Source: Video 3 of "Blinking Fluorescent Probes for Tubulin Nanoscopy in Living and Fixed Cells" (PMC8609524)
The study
The authors make small-molecule tubulin probes by joining taxanes (microtubule-binding drugs) to a spontaneously blinking far-red dye, HMSiR, and test them in several kinds of super-resolution microscopy.

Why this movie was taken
It is part of testing one probe, HMSiR-tubulin (cabitaxel-type taxane cabazitaxel plus dye), by single-molecule localization microscopy in living human U-2 OS cells. The general live-staining protocol is 100 nM probe for 1 h, imaged unwashed at room temperature. Blinking dye was recorded at 100 Hz with 640 nm Hilo illumination; the methods describe rebuilding each live image from 2500 camera frames (25 s). Single panel, 10 images. Black-red-yellow-white colour shows the reconstructed probe signal; the colour bar runs 0 to 4, units not stated. Scale bar length is not stated for this movie. The printed clock runs 0 to 2250 s, but the paper says about 4 min, so the label may lack a decimal point (225.0 s); treat absolute times as uncertain.

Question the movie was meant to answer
Can individual microtubules be followed over time in a living cell with this probe, and what, if anything, changes in them?

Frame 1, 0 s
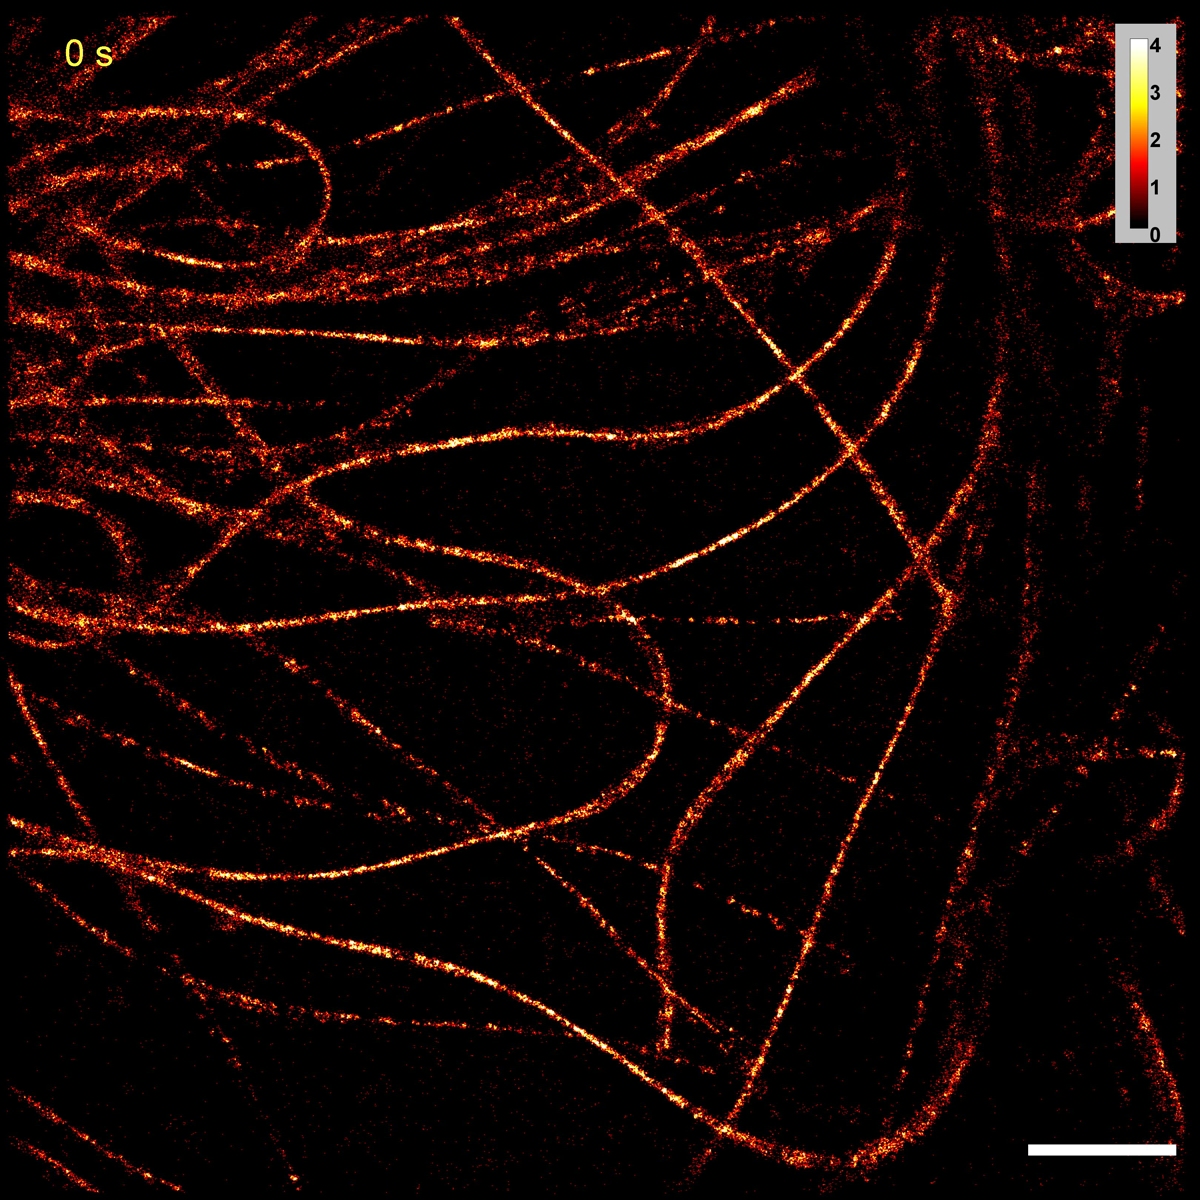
The microtubule network of a living U-2 OS cell forms long tracks that support the cytoplasm and carry motor-driven cargo. Each microtubule is a hollow tube of αβ-tubulin, about 25 nm wide. Its plus end normally grows while capped with GTP-tubulin and shrinks when the cap is lost, while motors, crosslinkers and actin flow bend and slide the shaft. HMSiR-tubulin carries cabazitaxel, and taxanes bind β-tubulin on the lumenal side and stabilise the lattice, so the probe may damp the dynamics it reports. Its dye blinks as it switches spontaneously between a dark closed form and a fluorescent open form, allowing single molecules to be localised. The experiment asks whether individual filaments can be followed, and whether they move, bend, grow or shrink.

At the start the array is intact and well labelled. Dense, overlapping microtubules on one side, probably nearer the cell centre, give way to sparse single filaments or tight bundles that run long distances and cross. Several curve smoothly or turn back in hairpins, consistent with stiff polymers bent by motors or confined by the cell edge. Because each image probably pools about 25 s, the sharp filaments barely moved, while the broad, grainy ones either shifted or lie out of focus. Apparent ends could be true tips, sparse labelling or exits from focus; one image cannot show growth or shrinkage.

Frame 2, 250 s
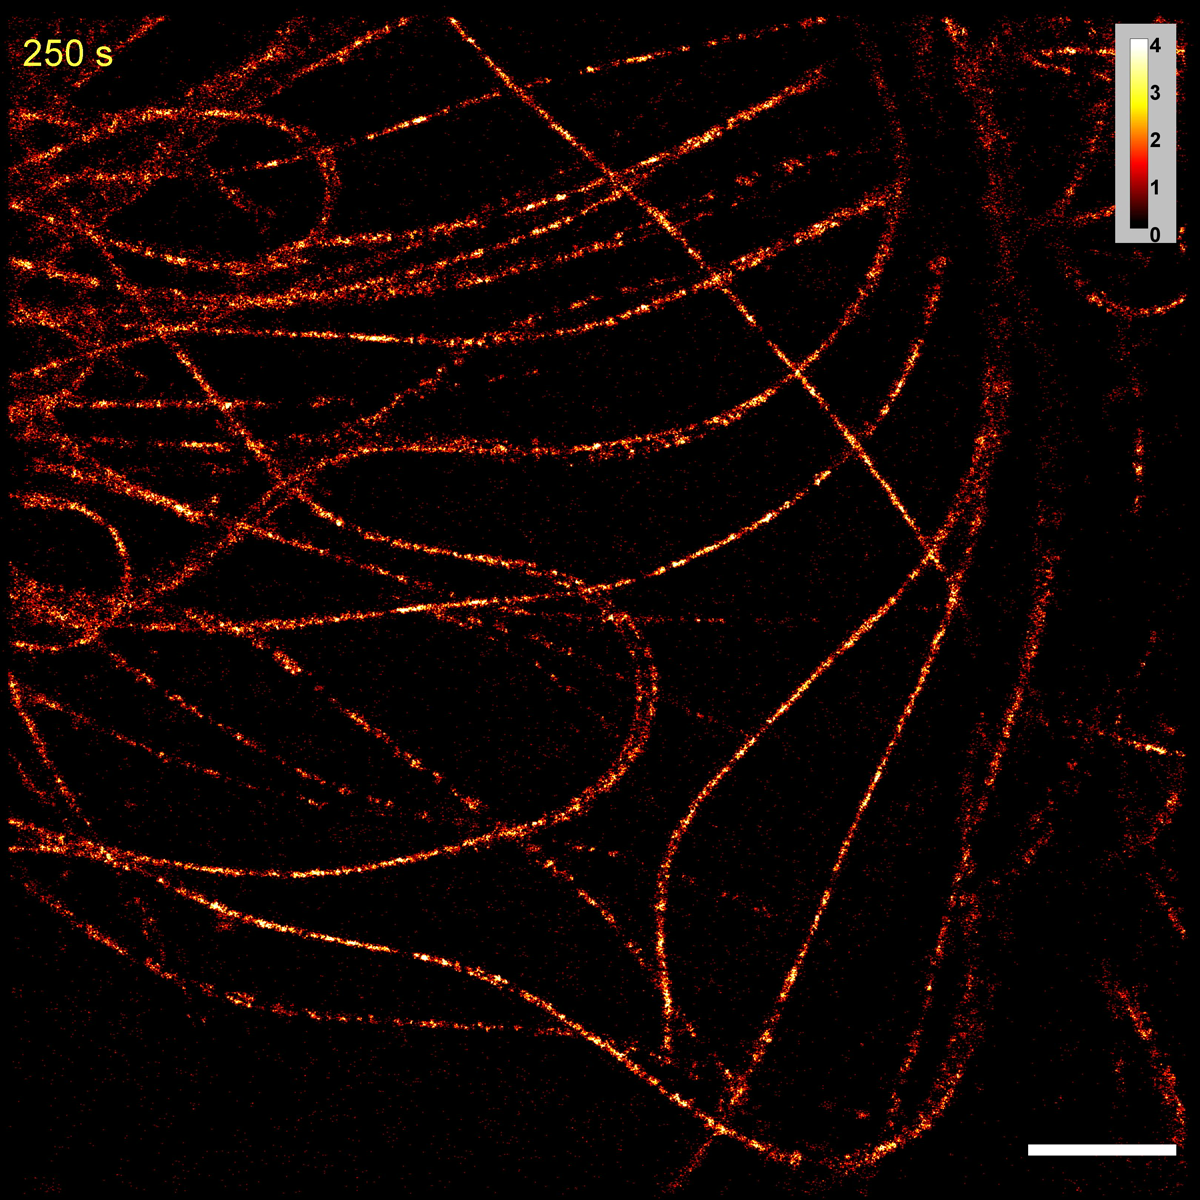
The cell keeps most of its long microtubules, but bends and shifts some shafts sideways. The long wavy filament across the middle loses its crest and flattens, while its crossing with the straight diagonal filament hardly moves. That local change argues against drift of the whole cell or stage, and suggests motors or cytoplasmic flow pushing a shaft held at certain points. The large hairpin's bend pulls back slightly and becomes a doubled track, either one microtubule caught in two positions within the window or two members of a bundle separating. Among the upper filaments, a smeared band resolves into a cleaner line, supporting the earlier idea that some grainy tracks were moving.

Thin, dotted microtubules near the large hairpin begin to lose their outer ends. A horizontal one loses most of its stretch beyond the hairpin's bend, more than a scale bar in length, and a shallow one beside it is reduced to sparse spots, while both keep their course nearer the hairpin. Shrinkage from the far ends, after loss of the GTP cap, fits best, because the thick filaments they crossed stay sharp; too few blinks could still exaggerate it. Filaments in the lower-left corner also disappear, through depolymerisation or leaving focus. The taxane probe has therefore probably not stopped shortening.

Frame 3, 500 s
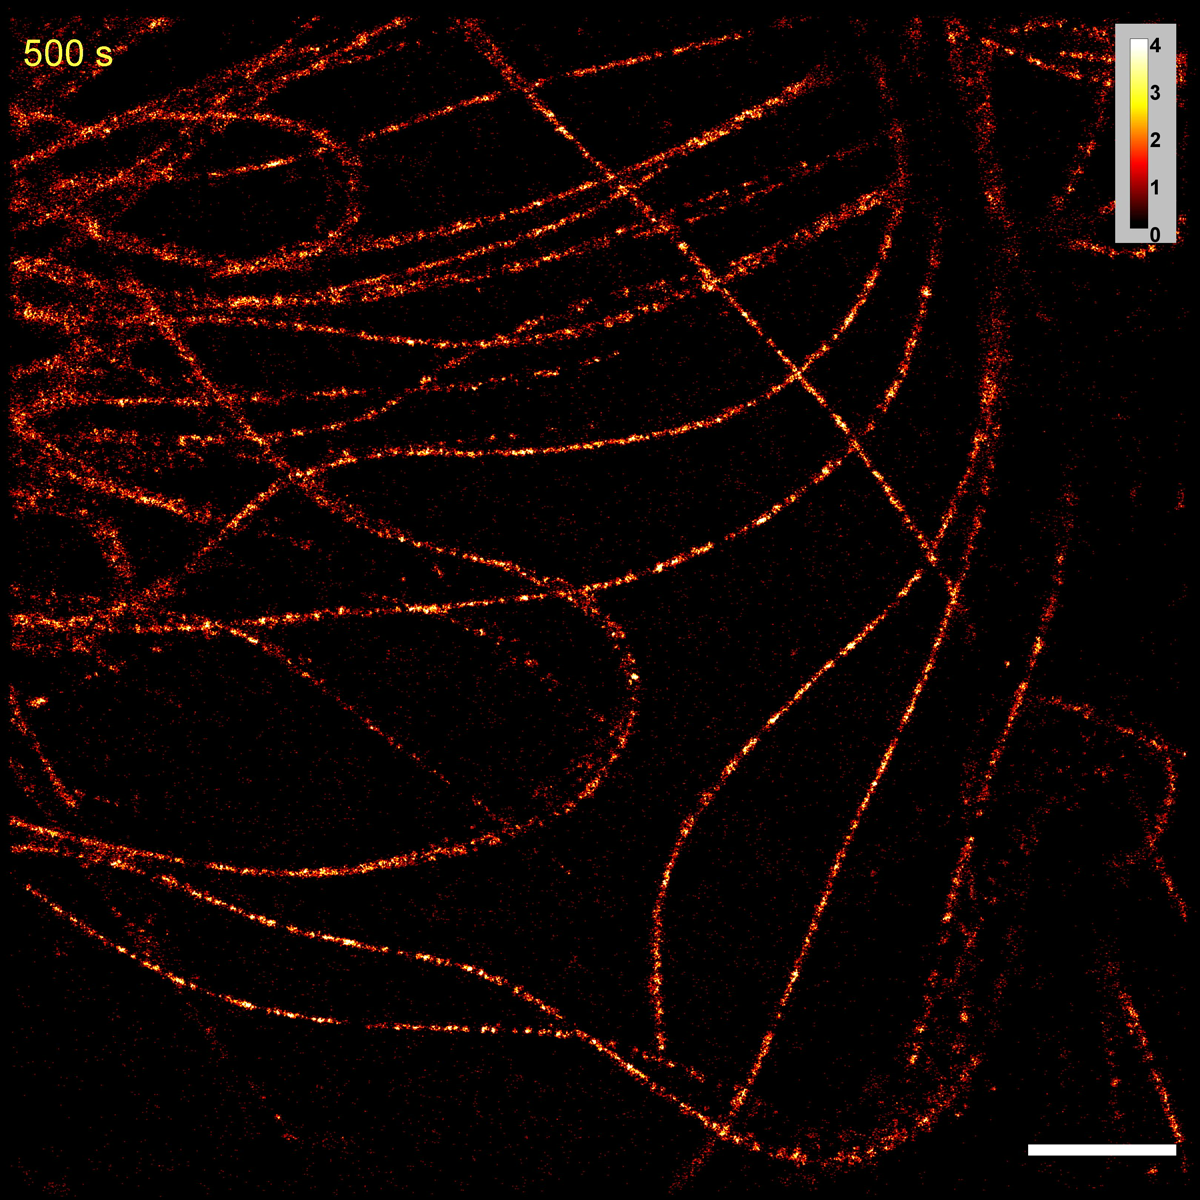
The array now splits into persistent, flexible microtubules and short-lived thin ones. The large hairpin's bend pulls back further and its doubled track narrows to one line, favouring the earlier idea of one microtubule caught moving, though bundled members may have come together. The small upper loop pushes outward the opposite way, and the straight diagonal filament swings near its upper end while its lower crossings hold. Such local, opposed motion fits motors or flow acting on shafts anchored at some points.

The thin horizontal and shallow filaments are gone beyond the hairpin. The steep thin diagonal loses its whole stretch beyond the hairpin, and the part left inside gives less than half its former signal, whereas the hairpin's own signal falls only slightly. A microtubule that shrank partway through the recording would look like this, so depolymerisation from the outer end is the best explanation, although no tip was caught retreating within one image.

Meanwhile a curved filament becomes more continuous near the right edge, and faint signal returns along one steep lower-left track. That return could be regrowth or refocusing; the filaments lost from the corner itself stay absent.

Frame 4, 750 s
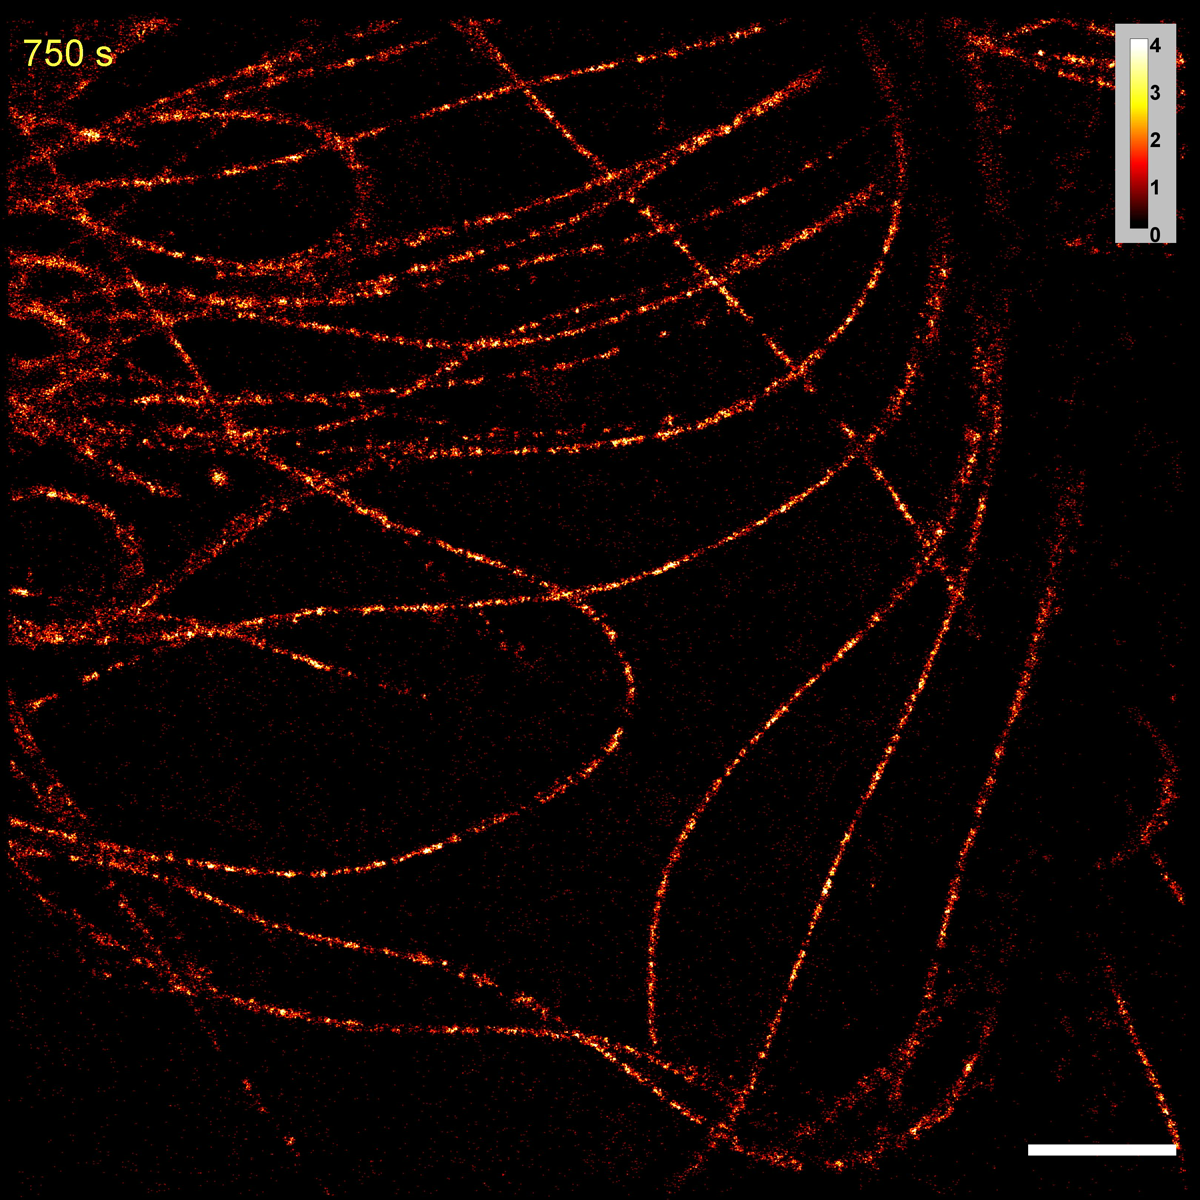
The network stays largely intact while some shafts straighten and others lose stretches. The wavy filament and the hairpin's upper arm lose their kinks where they cross, and the wavy one becomes broad and partly doubled there. The hairpin's bend stays sharp and nearly still. Local pulling or release of a shaft, probably by motors or crosslinkers, fits better than whole-cell drift.

The steep thin diagonal inside the hairpin is no longer detected along its old course. After the stepwise loss of its outer parts, this fits depolymerisation well. A short, shallower filament now starts from about the same place: it may be the shortened remnant swung to a new angle, or a different microtubule growing there.

The long straight filament gains a gap, with both flanking pieces still roughly in line. Severing or light-induced breakage followed by shrinkage could open it, but so could too few blinks or a local dip out of focus. If the gap persists or widens, breakage becomes more likely.

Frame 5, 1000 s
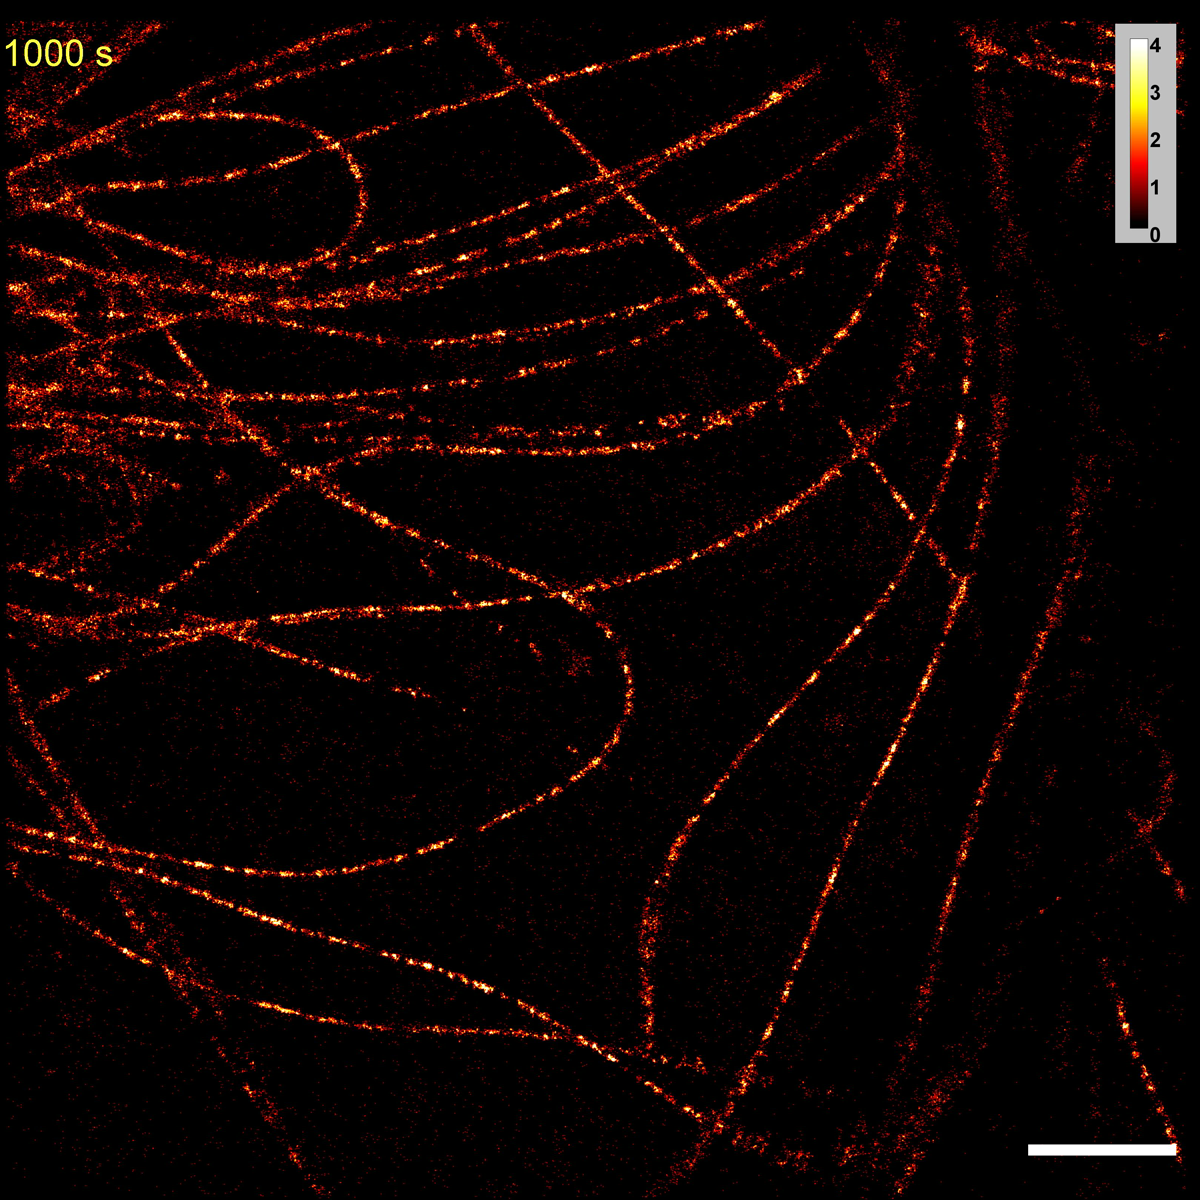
Several microtubules relax into smoother paths while others become mobile, so the array is being rearranged without a general loss of polymer. A kinked shaft that rose to join its upper neighbour now runs separately below it, probably because a crosslink or motor attachment let go. The upper loop's outer side and the diagonal below it sharpen from broad bands into lines, suggesting that they have settled. A lower filament also straightens before its junction. In contrast, the small left-hand loop spreads into haze, and the outer hairpin at the bottom right loses about a third of its signal as it blurs, through motion, defocus or the start of its loss.

The gap in the long straight filament persists and widens slightly on one side: the upper piece loses the stub that had reached past the neighbouring curved filament, while the lower piece's end stays put. One stable and one retreating end is what breakage would expose, although a local dip out of focus could still mimic it. The thin shallow filament inside the hairpin keeps about the same end. The steep lower-left track is now traceable farther, which fits regrowth as well as refocusing.

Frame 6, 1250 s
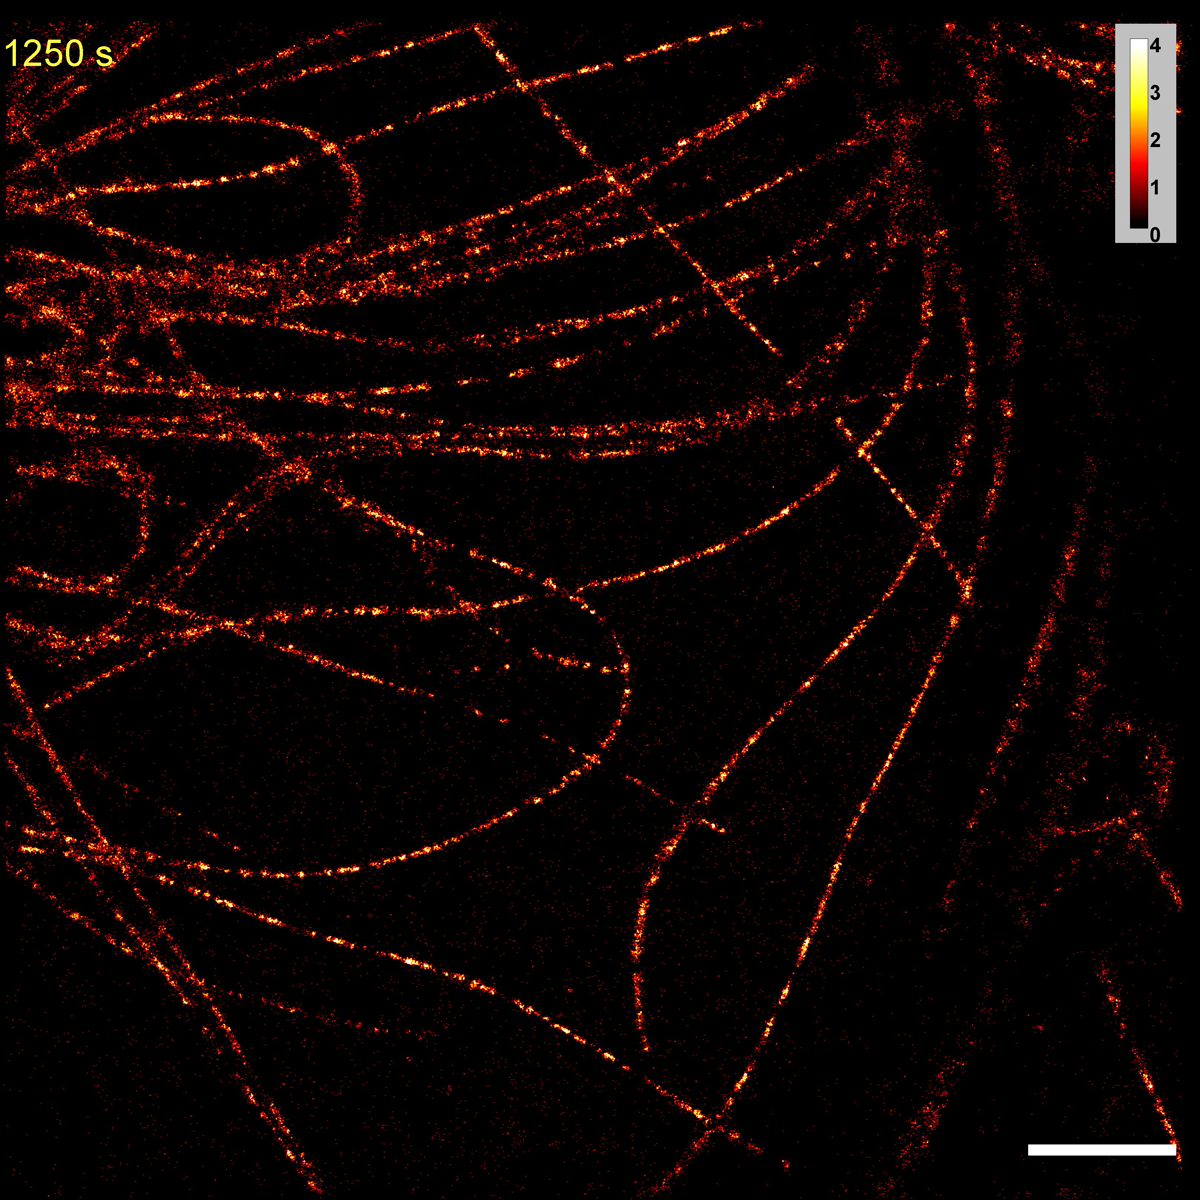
Thin microtubules now begin to push through the hairpin while older stretches disappear. The shallow filament inside it extends as a dotted line past the hairpin's bend and across the next long filament, adding nearly two scale bars. It takes a course that the earlier steep diagonal never followed, so new plus-end growth explains it better than an old shaft returning to focus. Two more thin filaments appear where there was none: a short one reaching the hairpin's bend and a faint, straight one running down to the hairpin's lower arm. A faint straight extension also leaves the central bundle toward the right-hand curved filaments, a candidate for growth or sliding. No tip was caught in between.

Loss continues beside this. The lower curved filament loses its outer half, and what remains is much fainter, as expected if it shrank during the recording. The far-right long filament blurs and fades from its lower end, through motion, defocus or shrinkage.

The long straight filament's gap widens again on its upper side only, which favours breakage, though blurring of the filament crossing there may exaggerate it. Lateral motion also continues: the small left-hand loop sharpens, so it persisted, whereas the upper bundle spreads and the short central diagonal doubles, either one shaft moving or two separating.

